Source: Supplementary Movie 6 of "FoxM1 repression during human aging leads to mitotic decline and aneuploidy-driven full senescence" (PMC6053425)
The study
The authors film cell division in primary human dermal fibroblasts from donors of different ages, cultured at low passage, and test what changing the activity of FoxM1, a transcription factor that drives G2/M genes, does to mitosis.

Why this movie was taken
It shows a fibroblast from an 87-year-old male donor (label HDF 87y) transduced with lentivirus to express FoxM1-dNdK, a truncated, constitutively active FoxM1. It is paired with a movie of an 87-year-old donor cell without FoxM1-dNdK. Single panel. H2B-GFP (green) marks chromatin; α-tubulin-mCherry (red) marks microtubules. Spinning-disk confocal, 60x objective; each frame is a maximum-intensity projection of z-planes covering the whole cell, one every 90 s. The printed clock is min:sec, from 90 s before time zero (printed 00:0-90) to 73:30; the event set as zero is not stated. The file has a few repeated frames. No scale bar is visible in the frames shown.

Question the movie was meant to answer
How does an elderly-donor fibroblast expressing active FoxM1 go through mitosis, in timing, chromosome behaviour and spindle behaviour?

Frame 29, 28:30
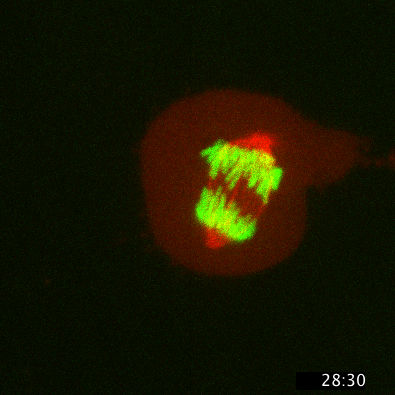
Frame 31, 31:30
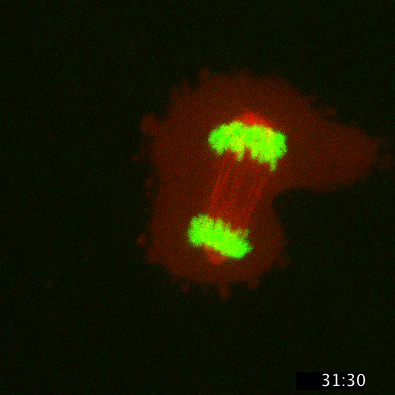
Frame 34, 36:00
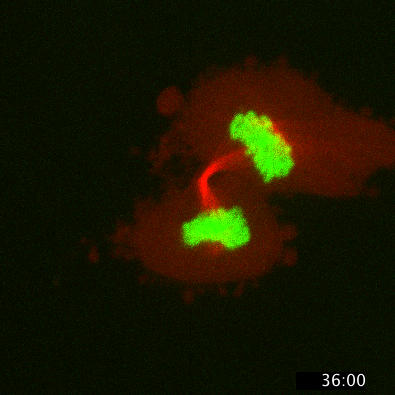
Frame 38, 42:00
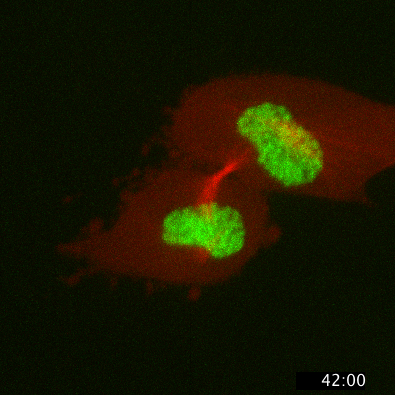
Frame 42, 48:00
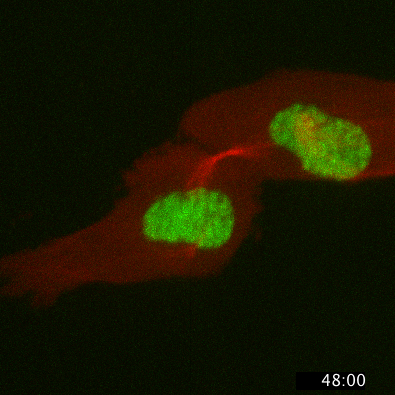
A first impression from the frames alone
Spindle swings off the old long axis around anaphase onset, and the daughters later restore that axis. Seen: the spindle lies roughly along the mother's original long axis through 24:00, with one pole facing the persisting process. It then turns steeply between 24:00 and 28:30, as sisters separate, so the division axis is far from the interphase axis. After respreading, the line between the nuclei swings back close to the mother's original axis (compare 00:0-90, 28:30 and 73:30). Known: in other adherent cells, spindles usually align with the interphase long axis or retraction fibres and hold it into anaphase. Inference: a late rotation away from the retained process could mean new cortical pulling as Cdk1 activity falls, or repulsion by the process, followed by adhesion-guided correction. A tilted spindle levelling in depth could exaggerate the rotation.

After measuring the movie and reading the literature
Spindle overshoots old cell axis; daughters drift back
In one of five fibroblasts whose spindle angle could be followed, the slowly turning spindle swung quickly past the cell's old long axis as the chromosomes separated, and the line between its two daughters later came back to that axis, for reasons the movie cannot show.

When a flat cell rounds up to divide, its spindle often finds the axis the cell had before rounding. The reader saw a spindle that kept to this axis and then swung off it at anaphase. The swing is real in this one cell; the keeping is not.

The mother lay at about 26 degrees. The spindle poles began at 124-146 degrees and the axis then turned counter-clockwise, with one small backward step. In metaphase it slowed, 16-26 degrees short of the old axis. It crossed that axis between 25:30 and 27:00 and ran on to 63 degrees at 28:30 and 73 at 31:30. So it passed through the old axis and overshot. Chromosomes and poles agree. The spindle was probably also levelling in depth, which a projection cannot measure; a simple model still gives a 60-65 degree turn.

The cause is untested. No motor, adhesion or retraction fibre was imaged. In this cell the left end kept retracting, and with the process cut away the rounded body's axis moved towards vertical before the fast turn; the right pole was close to the notch under the process. That made late shape change my first choice. But the body was nearly round, a smaller opening delayed the change, and a free-space measure was unstable. I then ran the same shape test on the other cells. Two of four divided far from their body axis, 42-49 degrees in Movie 1 and 70-74 in Movie 5, although both were more elongated; Movie 8 fitted, and Movie 2 was nearly round. Shape is therefore only a modest favourite over stronger anaphase pulling and chance.

The late swing occurred in none of the four other scorable cells, one of which carried the same FoxM1 construct, so it says nothing about age or FoxM1. Movie 5 wobbled about 20 degrees at this stage.

The return is better supported. The line between the daughters went from 72 to 24 degrees. Including this cell, four of five ended closer to the mother's axis than at anaphase; Movie 2 moved from 8 to 36 degrees off, and Movie 5's starting axis is weak. Respreading into the mother's footprint is already known, but memory is not shown here.

The paper prints this cell in Fig. 6a and scores only tilt. The nearest published result is that uneven retraction in prometaphase resets the spindle axis in HeLa and 3T3 cells. What remains is one cell with an overshoot, useful as a caution that a spindle may pass through an axis without being held there.

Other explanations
(a) Stronger cortical dynein/NuMA pulling as Cdk1 falls: fits the fastest 90 s, but turning had sped up (8 then 14 deg per frame) before visible separation, and 0 of 4 other cells swing. About 25%; untested, and could act with shape.
(b) Chance: an unusually large random excursion. Movie 5 wobbles about 20 deg at the same stage and this swing is 1 of 5. About 25%.
(c) Repulsion by the process: the pole leaves the notch but stays on the process side, and the upper daughter inherits the process. About 5%; not testable without cutting it.
(d) Levelling of a tilted spindle as the sole cause: plate and poles both turn, modelled 3D turn 60-65 deg under stated assumptions. About 5%; real z-stacks needed.
(e) Whole-cell rotation or drift: process and outline do not turn with the spindle. Excluded as sole cause.
(f) FoxM1-dNdK effect: no late swing in the one other FoxM1-dNdK cell (Movie 8); 1 of 2, so no support and no test. About 5%.
(g) For the return: daughter crawling, or space available to two spreading cells, rather than memory. About 35%.

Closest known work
Nearest: PMC12193269 (opened, passages): in HeLa and NIH/3T3 the last anisotropic axis before full rounding, set by uneven edge retraction, predicts spindle orientation better than the interphase axis. Same: rounding-stage geometry can override the interphase axis. Differs: their axis is prometaphase; here shape changes in metaphase, and 2 of 4 other cells here do not follow metaphase body shape.
PMC7614879 (opened, passages): retraction fibres guide the spindle and daughters respread to the mother's footprint. Same: the return. Differs: MCF10A with Ras, mainly tilt.
PMC7521479 (opened, passages): spindles turn toward the interphase axis after NEB even in round cells. Same: progressive turning. Differs: no passage read shows anaphase overshoot.
PMC6959978 (opened, passages): oblique anaphases reorient in telophase in mouse epidermis. Same: correction after anaphase. Differs: relative to basal layer, junction-dependent.
PMC11165716 (opened, passages): fly epithelium; metaphase elongation overrides the interphase axis, with anaphase long-axis rotation.
PMC11194556 (abstract only): ring-driven whole-cell rotation; here the turn precedes the furrow.
Left as new: one cell showing overshoot at anaphase onset followed by return.

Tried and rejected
Repeated frames as the source of the jump: frames 25-28 are duplicates but the clock step across them is one 90 s interval. Whole-cell rotation. A regular feature of these fibroblasts: 0 of 4 others. Body shape as a general rule for these cells: run after the first draft, failed in 2 of 4, so its probability was cut from 60% to 35%. Longest-chord test of free space: unstable. Checks gave no output and were rerun as 27 and 26. In a check the automated red-spindle angle is unreliable in Movie 5, where plate normals, nuclear axes and the red channel were used. In a check, pole finding at 9:00-10:30 follows the plate normal, so earlier angles come from checks.

